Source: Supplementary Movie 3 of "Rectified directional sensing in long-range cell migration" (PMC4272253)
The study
The authors use a microfluidic chamber with three controlled inlets to expose isolated, starved Dictyostelium discoideum cells to moving gradients of the chemoattractant cAMP, and film Ras activity and cell movement.

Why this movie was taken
It shows one AX4 cell, with no drug treatment mentioned, during a travelling bell-shaped cAMP wave (the text cites it with waves taking about 7 min to pass). Magenta is RFP-RBD, a Ras-binding domain that binds active Ras; membrane signal relative to cytosol is used as the readout. Green is fluorescein mixed with the cAMP to mark the stimulus, on a logarithmic intensity scale. There are two side-by-side areas: magenta on the left and, presumably, green on the right (dark in both frames checked). Confocal; one image every 15 s; stated duration 10.5 min, though the printed clock (read as min:s) goes from 00:15 to 08:30 in the usable frames. Field of view 0.06 mm × 0.06 mm, presumably per panel. Wave direction is not labelled.

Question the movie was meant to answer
How are RFP-RBD distribution and cell behaviour related to the stimulus over time?

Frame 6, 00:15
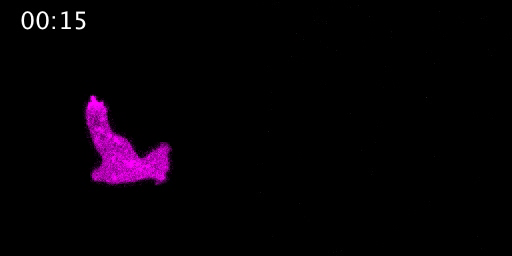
This starved Dictyostelium cell is built to chase cAMP. In aggregating populations, cAMP waves sweep outward from signalling centres and cells crawl toward the source. The cAMP receptor cAR1 activates heterotrimeric G proteins, which lead to Ras activation at the membrane; active Ras feeds PI3K, TORC2 and other routes to actin assembly, so pseudopods grow where Ras is on. RFP-RBD binds active Ras and moves from cytosol to membrane there. A symmetrical wave poses a puzzle: the gradient points toward the source as the wave arrives, but reverses once the crest has passed, so a cell that simply followed the gradient would turn back. The experiment asks how Ras activity and movement behave across both halves.

For now the cell explores without guidance. The fluorescein area is at its dark background, although a log display floor could hide a trace of cAMP. In the preceding minute the cell throws out and withdraws arms in different directions, and at 00:00 RFP-RBD is densest at the tip of the broader lobe. Within 15 s that label is gone and the long arm has lengthened by almost 5 µm, with RFP-RBD now densest at its tip. Such switching fits spontaneous, short-lived Ras patches, which excitable Ras signalling produces in cells without a gradient (PMC6432713). The cell is about 20 µm across, with no continuous membrane rim and no committed front.

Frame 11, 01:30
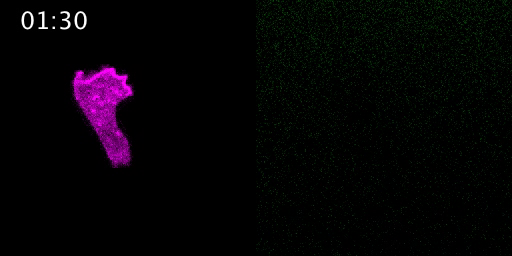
The cell turns from an uncommitted shape into a polarised one, with active Ras confined to the side that faces the incoming cAMP. By 00:45 the tip of the long arm has spread into a fan edged by RFP-RBD, and the competing lobe withdraws by about 01:00, leaving a narrow tail without a rim. The front advances roughly 7 µm, mostly in the first 45 s. Ras at the front probably drives actin-based protrusion there, while myosin II, not imaged, would pull in the rear.

The wave arrives from the front side. Averaged over the field, fluorescein first lifts above its background at about 00:30–00:45, with more ahead of the front than behind the tail; it is faintly visible by 01:15 and clearly graded by 01:30. The Ras rim therefore forms with the first detectable traces of the wave, so very low but rising cAMP could have triggered it. The arm itself was already growing before that, so an existing spontaneous protrusion that happened to face the source may have been captured and strengthened rather than newly placed; this one cell cannot separate the two.

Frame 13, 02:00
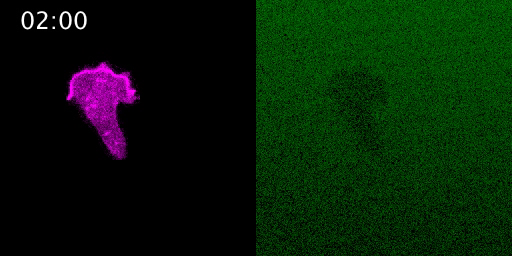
The cell is now climbing a rising cAMP gradient and keeps Ras active only on its up-gradient side. Between 01:30 and 02:00 the fluorescein increases around the whole cell but remains stronger ahead of the front than behind the tail, which strengthens the reading that the wave arrives from the front. The log scale understates that difference. The cell body shows as a silhouette because it largely excludes the dye.

Although cAMP now bathes the tail too, RFP-RBD makes no rim there. In other experiments, a sudden uniform cAMP rise activates Ras briefly all around the membrane. Here a fast local activator paired with a cell-wide inhibitor could confine the response, though the pre-existing polarity may contribute.

The RFP-RBD rim becomes smoother and extends around the sides of the front, which broadens from about 14 to 17 µm, while the front and tail each advance only 1–2 µm. Active Ras is therefore probably spreading actin protrusion sideways as much as forward.

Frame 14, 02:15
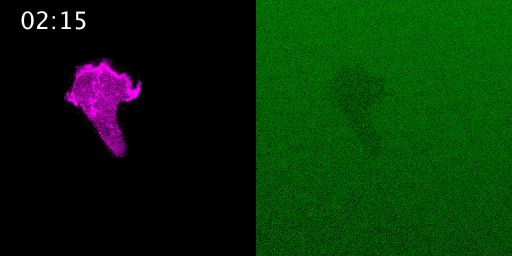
The cell keeps Ras active on its up-gradient half as cAMP rises, but the smooth front is breaking into several competing protrusions. Over these 15 s the fluorescein brightens around the whole cell and stays stronger ahead of the front than behind the tail, so the wave is still climbing.

RFP-RBD is now concentrated in a ruffled leading edge and at both corners of the front, while much of the flank leading to one corner has lost its rim. The opposite corner has curled into a strongly labelled cup. This could be a splitting pseudopod, a ruffle or a macropinocytic cup, which in other Dictyostelium work forms around a patch of active Ras; one optical plane cannot tell.

Patches this short-lived suggest that Ras excites and switches off locally within the broad zone the gradient permits. The tail still has no rim despite the higher cAMP, and front and tail each advance only about 1 µm, so polarity is holding while the front reorganises.

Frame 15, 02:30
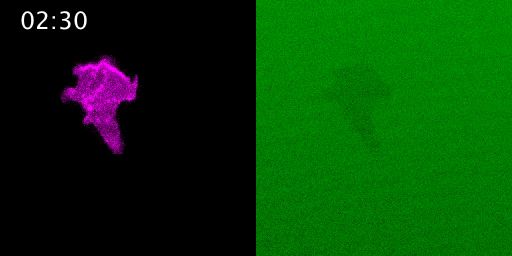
The cell is consolidating Ras activity along its up-gradient edge while the side patches fade, as expected if local Ras excitations compete within a zone set by the gradient. RFP-RBD now forms a more continuous rim along the leading edge, including the slope that was ruffled at 02:15. The cup at one corner has largely filled in and lost its intense label, leaving a small spike. No labelled vesicle appears beside it, so a short-lived ruffle or splitting pseudopod fits better than a completed macropinocytic cup, though closure outside this plane remains possible.

The opposite corner extends as a blunt arm with weaker label, and a small new bump appears on the flank behind it. Suppression of the sides is therefore probably incomplete, or the bump is a brief spontaneous protrusion.

Fluorescein is brighter everywhere and still strongest ahead of the front, so cAMP is still rising. The tail has no rim and advances less than 1 µm, like the front: polarity holds.

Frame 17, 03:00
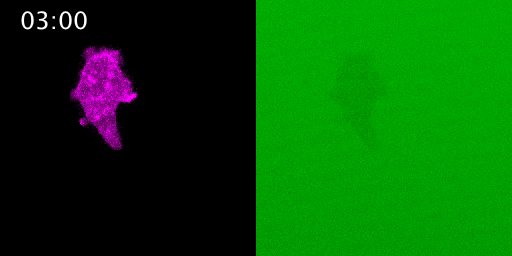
The cell loses its continuous Ras rim while cAMP is still rising, yet its front keeps moving up the gradient. From 02:30 to 03:00 the front advances about 2 µm and narrows, and the blunt side arm shortens by about 2 µm. The flank bump stretches into a thin projection by 02:45, then shrinks to a knob, so it fits a brief protrusion that failed.

At 02:45 a faint cap extends beyond the RFP-RBD rim. It is probably a thin new actin-driven protrusion only partly in the optical section, so its weak signal need not mean low Ras activity. By 03:00 the rim has faded along the slope, leaving patches near the leading tip and a labelled spike at one corner, which shows that side suppression is incomplete. Adaptation of the Ras pathway could explain the fading, while protrusions already under way carry the front on. Patches inside the cell could be membrane folds or vesicles.

Fluorescein rises around the cell, but its front-to-tail contrast is weaker on the log display, suggesting a shallower relative gradient, a second possible reason for the fading. Polarity nevertheless holds: the tail lacks a rim and follows by about 1 µm.

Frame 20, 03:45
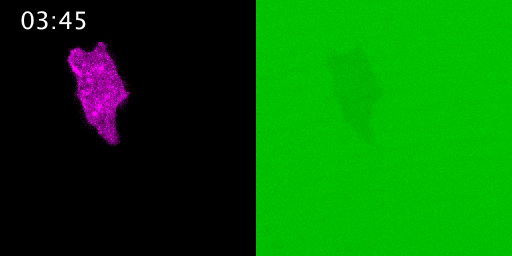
The cell keeps its polarity as the cAMP rise slows, but active Ras at the front is now limited to brief, separate patches and forward movement stops. Fluorescein still rises, with the smallest step between 03:30 and 03:45, and its gradient, though still pointing to the front, has become very shallow. The crest is close.

At 03:15 RFP-RBD marks a ruffled front only weakly, with a small hook at one corner. By 03:30 most of that label has faded, and a small labelled spike has appeared at the opposite corner. By 03:45 the spike has become a rounded lobe with RFP-RBD along its outer edge, beside a weakly labelled projection, so the front is forked. Weaker directional input or adaptation of the Ras pathway could explain why no continuous rim returns. Patches this brief match excitable Ras patches, which in other Dictyostelium work last about 16 s unless actin reinforces them (PMC7465517).

The old flank knob disappears and the side spike retracts to a small point, making the cell slimmer. The tail stays rimless and follows by about 1 µm; the front gains a little over 1 µm by 03:15 and then holds still. A patch near the tail base is internal, perhaps a vesicle or membrane fold.

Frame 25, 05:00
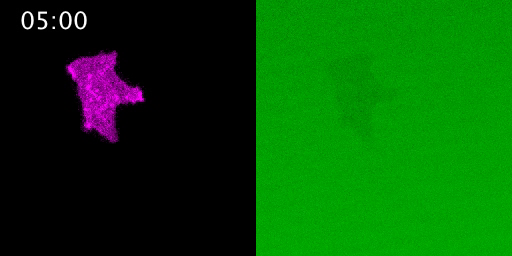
The cAMP crest has passed and the gradient has reversed, yet the cell does not turn around: it stalls and loses its single front. Fluorescein peaks around 04:00, when it is even from front to tail. By 04:15 it is already slightly lower ahead of the old front than behind the tail, and by 05:00 the reversed gradient is about as steep, on the same display, as the forward one was at 03:00.

The fork persists with a lengthening second prong at 04:15, then reshapes into a blunt edge with little RFP-RBD rim that sits about 2 µm further back, while the tail creeps forward less than 1 µm. Falling cAMP may withdraw the drive for Ras activation while a lasting inhibitor or cytoskeletal polarity keeps the rear from responding; this movie cannot separate these.

By 05:00 RFP-RBD marks one front corner and the tip of a flank arm, which grows about 3–4 µm from the old side spike, mostly after 04:30. This arm points across the gradient, so it is probably locally excited Ras escaping weakened side suppression. A small bump beside the tail, with a bright patch at its base, may be the first response to the reversed gradient or spontaneous; the tail tip stays rimless.

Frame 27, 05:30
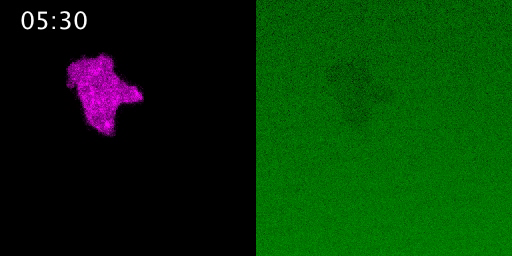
The cell now sits in a clearly reversed gradient but switches Ras off rather than re-aiming it. Fluorescein keeps falling and by 05:30 is plainly weaker ahead of the old front than behind the tail, yet no RFP-RBD rim forms on the tail. Its brightness is close to that of 02:15, and its slope on the display is about four-fifths as steep; the side facing more cAMP carried a strong Ras rim then and carries none now. A lack of cAMP or of gradient is therefore an unlikely reason for the silence. The labelled front corner and flank-arm tip weaken by 05:15; the corner has faded by 05:30 and only a trace remains at the arm tip.

Other experiments find Ras activity suppressed when cAMP falls with time, called rectification (PMC4859573). An inhibitor that outlasts the activator is one way to get it, and lasting cytoskeletal polarity could also contribute.

The flank arm stops growing but persists, while the labelled corner becomes a rounded, rimless lobe. The front barely moves and the tail draws in by about 1.5 µm, so the cell shortens without turning; residual myosin contraction is a likely cause. The bump beside the tail is absorbed, making a spontaneous protrusion more likely than the start of a reversal. The bright spot in the tail looks internal.

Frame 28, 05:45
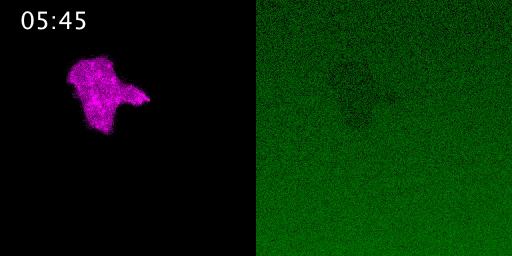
The cell still does not turn toward the receding wave. Its only clear activity is on the flank arm, which extends about 1.5 µm in 15 s and sharpens from a blunt end to a point, so the earlier pause was temporary. RFP-RBD is slightly denser at the very tip, suggesting a small Ras patch has re-excited there, although in so thin a process the signal is hard to separate from cytosolic probe.

Fluorescein falls again around the whole cell and stays weaker ahead of the old front than behind the tail. The arm tilts slightly toward the higher-cAMP side but still points mainly across the gradient. Local excitability escaping weak suppression therefore explains it better than re-aiming, though a weak gradient bias is possible.

The old front and tail remain without a clear rim, and each draws in by less than 0.5 µm. The bright spot in the tail fades without any tail protrusion, supporting an internal structure that moved or left the optical section.

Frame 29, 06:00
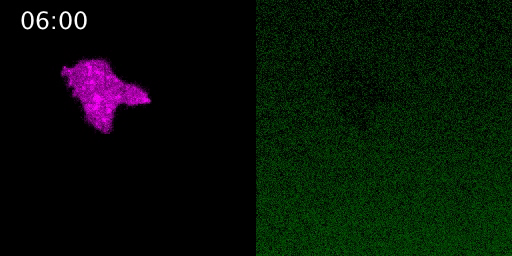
As cAMP drains away, the cell makes only small, scattered protrusions and still does not commit to a new front. Fluorescein drops sharply, almost erasing the cell's silhouette, but remains higher behind the tail, so a reversed gradient persists at much lower cAMP.

The rounded lobe at the old front's corner, on the side opposite the flank arm, pushes out a small knob of about 1–1.5 µm. RFP-RBD is at most slightly denser there, so the knob may carry a brief, weak Ras patch or be a protrusion made without detectable Ras activation. The flank arm nearly stops lengthening and becomes wedge-shaped, keeping a slightly denser tip. Protrusions on opposite sides, both mainly across the gradient, favour local excitability over steering, and weaken the idea of a gradient bias in the arm.

The old front edge draws in by about 0.5 µm, while the tail stays put without a rim. Brighter patches near the tail base lie inside the cell and do not indicate Ras activation at the rear membrane.

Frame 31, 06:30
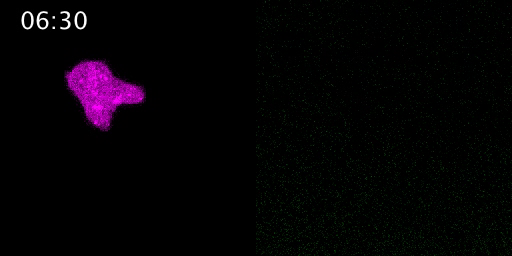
The cell withdraws its exploratory protrusions as the wave leaves, instead of turning after the receding cAMP. Fluorescein falls close to its starting darkness by 06:30. The remaining trace is still clearly stronger behind the tail, so the reversed gradient outlasts most of the dye, but no RFP-RBD rim forms on the tail.

The knob on the old front's corner blunts by 06:15 and is absorbed by 06:30. The flank arm shortens by a little over 1 µm and changes from a point to a blunt end, without a convincing membrane patch. Both protrusions have failed to become a new front so far. With little Ras-driven actin assembly to oppose it, cortical tension probably pulls them in and smooths the outline, leaving the cell at its most compact yet.

The tail also draws in by about 0.5 µm and the old front by less, so the cell compacts without moving off. The brighter spots near the tail base and arm base look internal.

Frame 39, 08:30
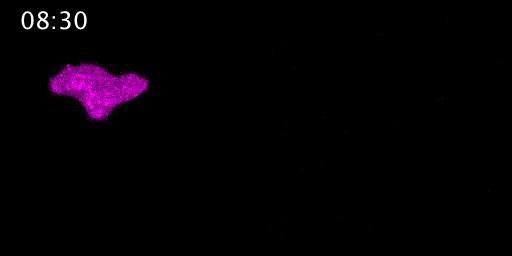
The wave has gone, and the cell loses its old polarity to protrusions from both sides. A trace of fluorescein remains at 06:45 and is gone by 07:15. By 06:45 the flank arm has re-extended about 2 µm and forked, and it then broadens into a lobe. The opposite corner grows out by 07:15, shrinks slightly, then extends again, gaining about 3–4 µm overall.

Neither protrusion wins, and neither has a clear RFP-RBD rim. They may be driven by brief Ras patches too weak or short to catch at 15 s intervals, or by the actin network's own excitability. In other Dictyostelium work the two are coupled, and a pseudopod arising from the contractile cortex needs a strong Ras patch to start it (PMC7465517), which favours missed patches. The tail gradually draws in by about 2 µm, probably through cortical tension, while the old front hardly moves, so the cell now stretches across its former axis.

Overall, strong Ras activity and forward movement accompanied rising cAMP, with the continuous rim ending about a minute before the crest; neither reappeared toward the receding wave.

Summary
Starved Dictyostelium cells sense cAMP through receptors and G proteins that activate Ras, which promotes actin-based protrusion. Up to 00:15 this cell has no committed front and throws arms in several directions. By 00:45 one arm spreads into a fan edged by RFP-RBD, just as the first traces of fluorescein become detectable ahead of it. As cAMP rises, active Ras stays on the up-gradient side while the tail remains rimless; the rim is strongest around 02:00, and at 02:15 the front splits into ruffles and a curled corner. The continuous rim fades by 03:00, a minute before the crest, leaving small patches. The leading edge advances roughly 13 µm between 00:15 and 03:15, then stops. Fluorescein peaks around 04:00 and the gradient reverses by 04:15, but the cell stalls. RFP-RBD becomes mostly cytosolic by 05:30, the front draws back a few micrometres and the tail pulls in, so the cell shortens without turning. A flank arm extends across the gradient at 05:45. With the dye gone, lobes on opposite sides stretch the cell across its old axis by 08:30. Adaptation combined with a weak response to falling cAMP fits this, but the molecules responsible are not imaged.

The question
For this cell, the movie answers the descriptive question fairly clearly. Ras activity and forward movement accompany rising cAMP (02:15) and weaken before the crest (03:45). At 05:30 the dye is about as bright as at 02:15 and the reversed gradient is about four-fifths as steep on the display, yet no Ras rim forms on the tail and the cell does not reverse. So cAMP level and gradient direction alone do not predict the response. Sensitivity to whether cAMP is rising or falling would explain it, and Ras suppression by falling cAMP, called rectification, is reported elsewhere (PMC4859573). This single pass cannot prove it, because the falling gradient also points at an already established tail: adaptation, a lasting inhibitor and cytoskeletal polarity could each keep the rear silent. There is one cell, one wave and no perturbation. In the study's film of many cells under repeated waves, cells moved fastest toward the source as cAMP rose and mostly continued that way more slowly as it fell, so failure to reverse is not peculiar to this cell.

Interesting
First, the Ras front forms together with the first detectable dye (00:30–00:45), on an arm that was already growing. The cell may respond to very low cAMP, or the wave may have captured a spontaneous arm that faced the source by chance. I am unsure which; filming many cells with a more sensitive dye readout, and with dye-only waves, would tell.

Second, the continuous rim breaks into patches that change within 15–30 s while cAMP is still rising (03:00 to 03:45), and the front advances a little further without it. This suggests adaptation or a shallower relative gradient, with local excitability taking over. The change is clear, but its cause is only moderately supported, since folds or focus could contribute. Fast volumetric imaging with a membrane reference, and waves of different speed, would test it; one model predicts that slow waves re-activate Ras at the rear (PMC4859573).

Third, the flank arm grows from an earlier side spike (03:45) and, with the opposite lobe, persists to 08:30 without a clear Ras rim. It could reflect local cytoskeletal memory, actin excitability or brief Ras patches missed between frames. Confidence is low. Co-imaging RBD with an actin marker at shorter intervals and inhibiting Ras after the wave would test this.

